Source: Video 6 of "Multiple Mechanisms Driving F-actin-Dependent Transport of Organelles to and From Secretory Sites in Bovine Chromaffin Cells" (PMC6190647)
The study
The authors use live confocal microscopy of cultured bovine adrenal chromaffin cells, which are neuroendocrine secretory cells, to examine the cortical F-actin cytoskeleton and organelles while secretion is triggered by depolarization with high-potassium (59 mM KCl) solution.

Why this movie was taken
It looks closely at F-actin structures in the cell cortex together with secretory vesicles. One cortical section in the equatorial plane of a single cell is shown, at 30°C. Green is EGFP-LifeAct, which labels F-actin; red is RFP-NPY, which labels dense-core secretory vesicles (chromaffin granules). There is one merged panel, after an opening title card reading "F-actin cytoskeleton ring". According to the legend, "S" marks the stimulus time and playback is 5x accelerated. The methods describe 60 s recordings with stimulation from 10 to 50 s; whether the file covers exactly this is not stated. No drug treatment is mentioned. Frame interval and scale are not given.

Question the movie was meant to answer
How do ring-like F-actin structures in the cortex behave over time around stimulation, and what relation, if any, do vesicles have to them?

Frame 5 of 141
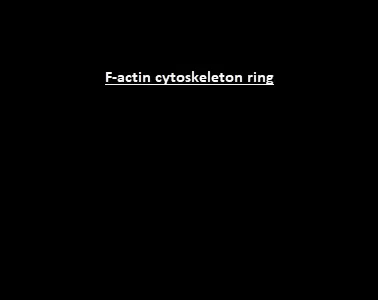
Bovine adrenal chromaffin cells store catecholamines and peptides such as NPY in dense-core granules, and they release them when depolarization opens voltage-gated calcium channels and the calcium that enters drives SNARE-mediated fusion at the plasma membrane. Beneath that membrane lies a cortical F-actin mesh with two roles known from other work: it restrains granules and holds a reserve pool back from the membrane, and, with myosin II, it helps carry granules to release sites and influences how fusion pores expand. Calcium entry remodels this mesh within seconds, partly through severing proteins such as scinderin and gelsolin, and new polymerization follows.

Here EGFP-LifeAct reports where filaments are dense, and RFP-NPY reports granules, so an equatorial section cuts the cortex edge-on and can show whether actin forms rings, and whether granules sit inside, beside or away from them. High potassium then tests whether rings open, close or move as secretion is triggered. A ring could be a gap in the mesh that gives granules access to the membrane, a cage around a granule or another organelle, or a structure unrelated to secretion.

The cell's state cannot be judged yet, because this frame is only the title card, with no LifeAct or NPY signal; the resting cortex still has to be seen.

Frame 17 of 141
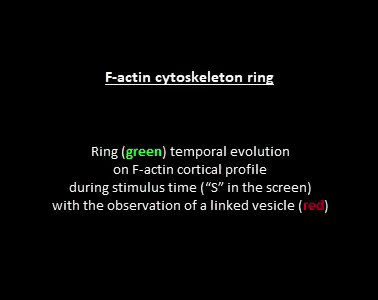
The chromaffin cell is still unseen: the title card has only gained text, so neither resting cortex nor granules can be judged. The text does narrow the question, because the authors describe a ring evolving on the cortical F-actin profile during stimulation and a single granule "linked" to it.

That link is their reading and needs testing. A granule physically tethered to the ring's filaments, for example by myosin II or V as known from other work on these cells, should keep its place on the rim and move when the rim moves. A granule that merely lies nearby should jitter or drift independently of it. If the granule instead fuses, its NPY signal should fade or vanish at the membrane, although leaving the thin confocal section would look much the same. Actin changes that begin before "S" appears would point to ordinary cortical turnover rather than a response to calcium entry.

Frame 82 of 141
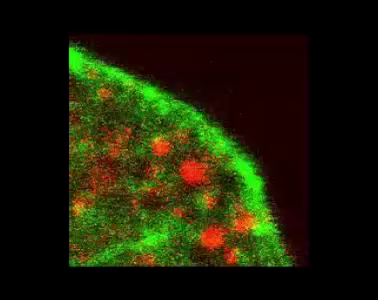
The chromaffin cell comes into view with a dense actin cortex still separating most of its granules from the membrane. No "S" is showing, so this is probably the resting state. LifeAct forms a continuous but uneven band along the cell edge, with dense patches joined by fainter stretches, as expected of a mesh whose filament density varies locally. A fainter actin strand runs through the deeper cytoplasm, possibly part of the internal network that in these cells can serve as tracks for granules.

Most NPY granules lie inward of the cortex, consistent with a reserve held back by the mesh. One touches the cortex's inner face beside a dense actin patch and is the best candidate so far for the "linked" vesicle, although overlap at this resolution does not prove attachment. A nearby pocket just under the cortex, poor in both markers, could be a ring's interior or an unlabelled organelle such as a mitochondrion. No closed ring is clear yet.

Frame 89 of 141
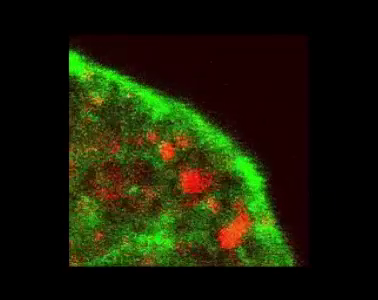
The resting cell is already moving its granules, with no "S" yet shown. The deeper large granule beside the cortex-touching one advances toward it in small steps of consistent direction, until their NPY signals merge into one elongated body. Neighbouring granules jitter or shift in other directions, so drift of the whole cell does not explain the approach. Myosin- or microtubule-based transport could, as could a confined random walk. The merging probably means two granules lying closer than the microscope can separate. NPY is not lost, so exocytosis is not indicated, and granule-granule fusion cannot be claimed.

The cortex-touching granule largely keeps its place while the LifeAct patch beside it becomes less compact, which fits loose tethering or crowding but does not prove attachment. Elsewhere the actin band redistributes modestly and stays continuous, suggesting ordinary filament turnover. The marker-poor pocket persists without becoming a clear closed ring.

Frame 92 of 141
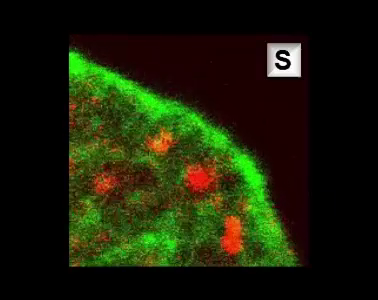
The cell has now reached the stimulus mark, but what changes here began before it, so it cannot be credited to calcium entry. The granule that touched the cortex swings inward off the actin while staying against its partner. The two show separately with a waist between them just before "S", then line up roughly parallel to the membrane, leaving a strip of dimmer cytoplasm next to the cortex. This supports two adjoining granules rather than a fused body, and it weakens my earlier suggestion of tethering to the cortical patch. Their pivoting together probably reflects mutual adhesion or a shared cytoskeletal cage, though movement through the thin section could contribute. NPY stays strong in both, so neither has emptied.

Deeper in, three smaller granules crowd into one patch, showing that resting mobility is widespread. The LifeAct band remains continuous at stimulus onset, with no breach, and the marker-poor pocket beneath it still lacks a convincing closed actin rim.

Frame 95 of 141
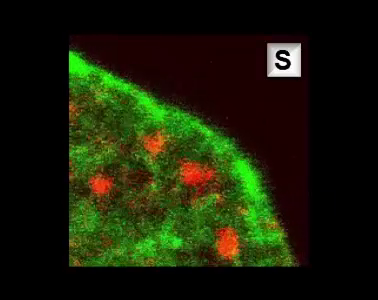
Just after the stimulus mark, the cell remodels its cortical actin locally rather than dissolving it. Along the flank beside the granule pair, a broad, diffuse LifeAct band resolves into a narrower inner strand that hooks outward below, partly enclosing an actin-poor patch at the membrane side. A small NPY spot grows clearer in that patch over successive frames, making this a better ring candidate than the marker-poor pocket I followed earlier. The rim is not closed, and the spot may simply be a granule entering the section. Calcium-driven severing with regrowth at the edges could produce this, but so could the turnover already seen at rest.

The granule pair shifts slightly farther inward and shortens, losing its waist, probably because one granule tilts over or under the other. Their NPY remains strong, so release is not indicated. The large central granule now has a smaller NPY lobe facing the cortex, probably a neighbour coming alongside. The dense cortical patch beyond it persists, while the stretch above it thins modestly.

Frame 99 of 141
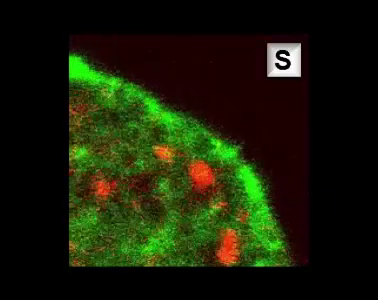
After stimulation, the cell opens a distinct actin-poor pocket just under its cortex, between the inner face of the long dense patch on the upper shoulder and a small NPY granule. LifeAct there drops suddenly about two frames before this one and stays low, and the granule touches the pocket's deep edge. No actin rim surrounds it yet, so local severing could have cleared it, or an unlabelled organelle or vacuole could have arrived or swollen there. Farther along the convex shoulder, diffuse LifeAct condenses into a separate bright cluster, leaving a faint seam beside the next dense patch and a vaguer pocket just inside it. Local polymerization or myosin-driven bundling could do this, though resting turnover remains possible.

My previous ring candidate on the flank does not close. Its small NPY spot, lying at the membrane, falls to near background within a single frame. LifeAct rises there only briefly, and the patch then stays dim inside its hooked strand. Release at the membrane or exit from the thin section would look alike.

Deeper in, the large central granule loses its fainter lobe and becomes one compact body, probably because a neighbour slipped behind it or out of the section. The pair near the flank keeps strong NPY. No retained large granule shows release.

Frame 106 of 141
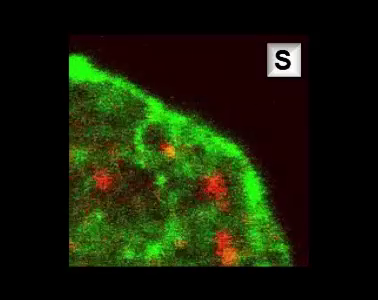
The cell assembles its first convincing actin ring, attached to the inner face of the cortex, and a granule sits on its rim. The order is informative: the actin-poor pocket first widens without any rim, to about twice the apparent width of the granule beside it, and only then does a thin LifeAct arc appear on its far side and brighten, while the cortex forms its roof. Actin therefore probably gathers around a pre-existing compartment, perhaps an unlabelled organelle or endocytic vacuole, one wider than the neighbouring granule. A ring sliding into the section remains possible.

The granule moves deeper as the pocket's deep edge widens toward it, stays on that edge as the arc forms, and increasingly overlaps LifeAct. Keeping contact while the edge moves is a first hint of a link, although being pushed aside would look the same. It keeps its NPY, and the base of the ring stays incomplete.

The vaguer pocket on the shoulder was transient: actin filled it and its seam. The large central granule moves toward the cortex while its NPY dims and spreads, probably through defocus, since it never reaches the membrane. The flank pair separates again, supporting two granules.

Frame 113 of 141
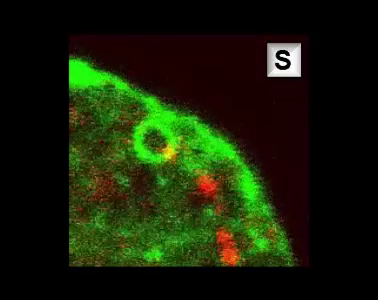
The cell completes the ring, building a continuous actin shell around a compartment that stays joined to the inner cortex. The open base fills within the first few frames, then LifeAct brightens and thickens around the whole rim. The outer outline stays put while the lumen's area shrinks by about a fifth, so the shell grows inward; a purse-string drawing the whole ring smaller fits less well. The lumen is poorer in LifeAct than nearby cytoplasm, suggesting an organelle or endocytic vacuole, though the optical section may be contributing.

The granule holds its position on the deeper rim, and its NPY overlaps increasingly with LifeAct as actin builds there. That persistence strengthens the case for attachment, but the ring barely moves in this interval and so does not test it further. Its NPY persists, so release is not indicated.

Beside the ring, actin thins into a shallow pocket under a narrow cortical roof. The large central granule becomes compact again, supporting my defocus reading, while a deeper granule fades far from the membrane, probably leaving the section.

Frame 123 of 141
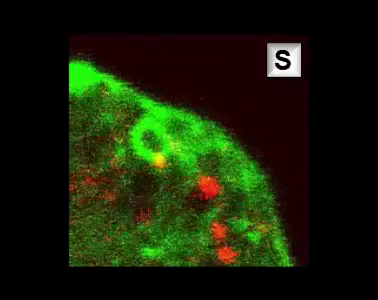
The cell keeps its actin ring while thinning the cortex beside it, so filaments are being lost locally rather than everywhere. Along the convex flank, the compact LifeAct band steadily breaks up into a broader, dimmer mesh, losing up to about two fifths of its signal. The ring and the dense patch farther along the edge stay bright, which argues against bleaching or defocus of the whole cell. Calcium-activated severing, by scinderin for example, could cause this, but so could the turnover seen at rest.

The ring's rim keeps thickening inward: the lumen loses roughly another third of its area, becomes oval, and gains LifeAct inside. Continued polymerization, compression or a shifting section plane could each explain that. Next to it, the shallow pocket becomes a second actin-poor cavity framed by LifeAct under the cortical roof, though with a weaker and broader rim than the ring's.

The granule travels a short way around the rim toward its deepest side and ends on the outer face, still touching actin. This favours a link that can slide or roll over a rigid tether, and its NPY is retained.

The large central granule stays put although the cortex ahead of it thins, so thinning alone does not bring it to the membrane. The deeper granule I reported fading briefly brightens again, supporting movement through the section.

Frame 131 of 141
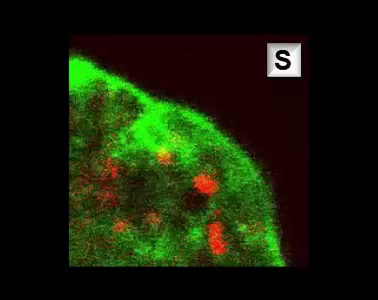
The cell now closes the ring's lumen, turning the actin shell into a dense, wedge-shaped patch still joined to the cortex. The lumen first tilts and hazes over. LifeAct then fills it quickly, leaving only a faint trace at the end, while the outer outline shrinks little. Inward polymerization or an actin coat squeezing a shrinking compartment would fit. Contracting actin coats are known on the large fused granules of lung alveolar type II cells (PMC4359923), whereas in chromaffin cells small fused granules appear to be merged by actin-dependent membrane tension (PMC5013665). A cap of the shell sliding into the section would look similar, although the neighbouring cortex and large granule stay sharp. The second cavity beside the ring remains open.

The granule remains at the patch's deep face, but overlaps less with LifeAct, with NPY still clear. It neither enters the lumen nor reaches the membrane, which favours a loose association over ring-guided release. A weaker NPY-and-actin spot on the ring's flank brightens, then blurs.

Actin regathers only at the very edge, as a thin band along the upper shoulder and the lower flank. The formerly dense band behind the edge keeps thinning along the flank between them, so the broad cortex there is not restored. The lower flank edges inward modestly. The granule pair there realigns end to end, keeping its NPY.

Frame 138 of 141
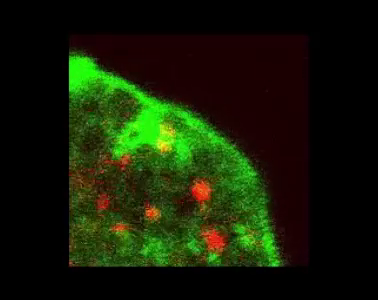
The cell keeps its collapsed ring as a dense actin focus after the stimulus mark disappears, so ending the stimulus does not visibly reopen the lumen or disperse the filaments. The mark was shown for 40 frames, matching the 40 s stimulus in the methods, so one frame is probably about one second. The LifeAct patch keeps its overall area, but its brightest core grows by about half and strands reach inward on both sides, one of them framing a small actin-poor gap. Filaments are therefore still gathering or assembling; myosin-driven packing or new polymerization could do this.

The linked granule moves toward the membrane by most of its own apparent width, into the notch between these strands, and overlaps LifeAct more. A second NPY spot on the patch's flank brightens again and persists beside it, probably as another granule. The patch's deep edge retracts in the same direction by about half as much while the rest of the cytoplasm stays still, so drift does not explain it. That is the best hint so far of linked movement, though crowding or local flow could do the same. Neither granule reaches the membrane or loses NPY.

Elsewhere the lower pair shortens into one body, probably by tilting, and the large central granule drifts slightly inward. Release remains undemonstrated for the granules I could follow.

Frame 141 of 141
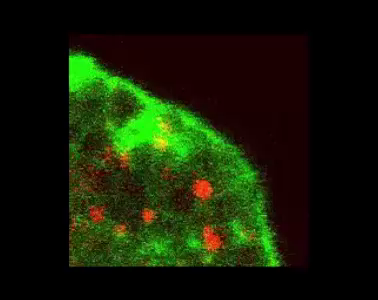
The cell is still adding or gathering filaments at the collapsed ring when the recording ends. LifeAct fills the small gap between the core and its deeper strand, turning them into one solid wedge joined to the cortex. The wedge as a whole does not shrink, so turnover with local assembly fits better than contraction alone, though the section plane may also shift.

The two NPY granules on the wedge's flank move slightly toward the core, and the strand beyond them shifts the same way. This modestly strengthens the case for linked movement, but the step is small and crowding would do the same. A third granule keeps touching the wedge's deep tip. Farther in, one small granule wanders away from the cortex, and the lower pair shows two lobes again, consistent with tilting.

Overall, this cell built, filled and kept a cortical actin focus with granules at its edge. None of the granules I could follow around the ring passed through it or visibly released NPY, so a role in secretion, and dependence on the stimulus, remain unproven.

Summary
Chromaffin cells hold dense-core granules behind a cortical F-actin mesh, and calcium entry during depolarization is known to remodel that mesh while triggering fusion. The file holds 60 live frames with the stimulus mark on 40 of them (92-131), matching the 60 s recording and 40 s stimulus in the methods, so one frame is probably about 1 s. At rest (82-91), LifeAct marked a continuous, uneven cortex; NPY granules lay mostly inward and were already moving, and two large ones came together. About 5 s after the mark appeared (97), an actin-poor pocket opened between the cortex and a small granule. It widened without a rim to about twice the granule's apparent width (by 102). An actin arc followed at 104, and the ring was closed by about 109. The shell then thickened inward: the lumen shrank steadily and was filled by about 130, just before the mark ended. Meanwhile the flank cortex lost up to about two fifths of its LifeAct (113-123). Later actin regathered only as a thin band on the shoulder and lower flank; the broad band between them was not restored. A second, weaker cavity formed beside the ring. After the mark, the filled ring persisted as a dense wedge with granules beside it (132-141). No granule followed around the ring visibly released NPY; one small spot at the flank membrane vanished within a frame (97), by release or by leaving the section.

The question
Partly answered. In this cell, the ring formed, closed and filled during the stimulus mark (97-131), then remained as a dense focus. A small granule touched the pocket from the start, shifted as it widened (98-104), slid around the rim (113-123), and moved toward the membrane with the patch's deep edge (131-138). This shows persistent association with modest hints of co-movement. It does not establish a physical tether, passage through the ring, or release there. Another stimulated cell from the same study (Movie 7) shows the same sequence of pocket, ring and filling beginning after its mark, with a granule on a rim, so this is not a single accident. Dependence on the stimulus is still unproven, because cortex and granules were already changing at 82-91 and there is no unstimulated control.

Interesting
1. The pocket preceded its actin rim, and the shell thickened inward until the lumen filled (97-131). The cell may coat an existing compartment, such as an endocytic vacuole or compound-fusion cavity, and then squeeze it. Contracting coats are known on large fused granules (PMC4359923), but in chromaffin cells small fused granules seem to be merged by membrane tension, and consistent actin rings around NPY granules were not seen (PMC5013665). Confidence is moderate for the order and low for identity, since a shell moving through the section could look similar. Fast z-stacks with a membrane dye and extracellular fluid tracer, with Arp2/3, formin or myosin II inhibition, would test this.

2. Actin accumulated at the ring and in the dense patch at the far end of the cortex while the flank thinned (99-127). These sites may compete for a limited actin pool. The uneven change is clear; competition is a guess. Photoactivatable actin and whole-cell volumes could test it.

3. The granule stayed at the ring's border rather than inside it. Secretory machinery is reported at the borders of cortical actin cages in these cells (PMC5748413), so the rim might position granules for release, though none was seen here. Confidence is moderate for position and low for function. Labelled SNAREs or calcium channels with a pH-sensitive granule cargo would test it.

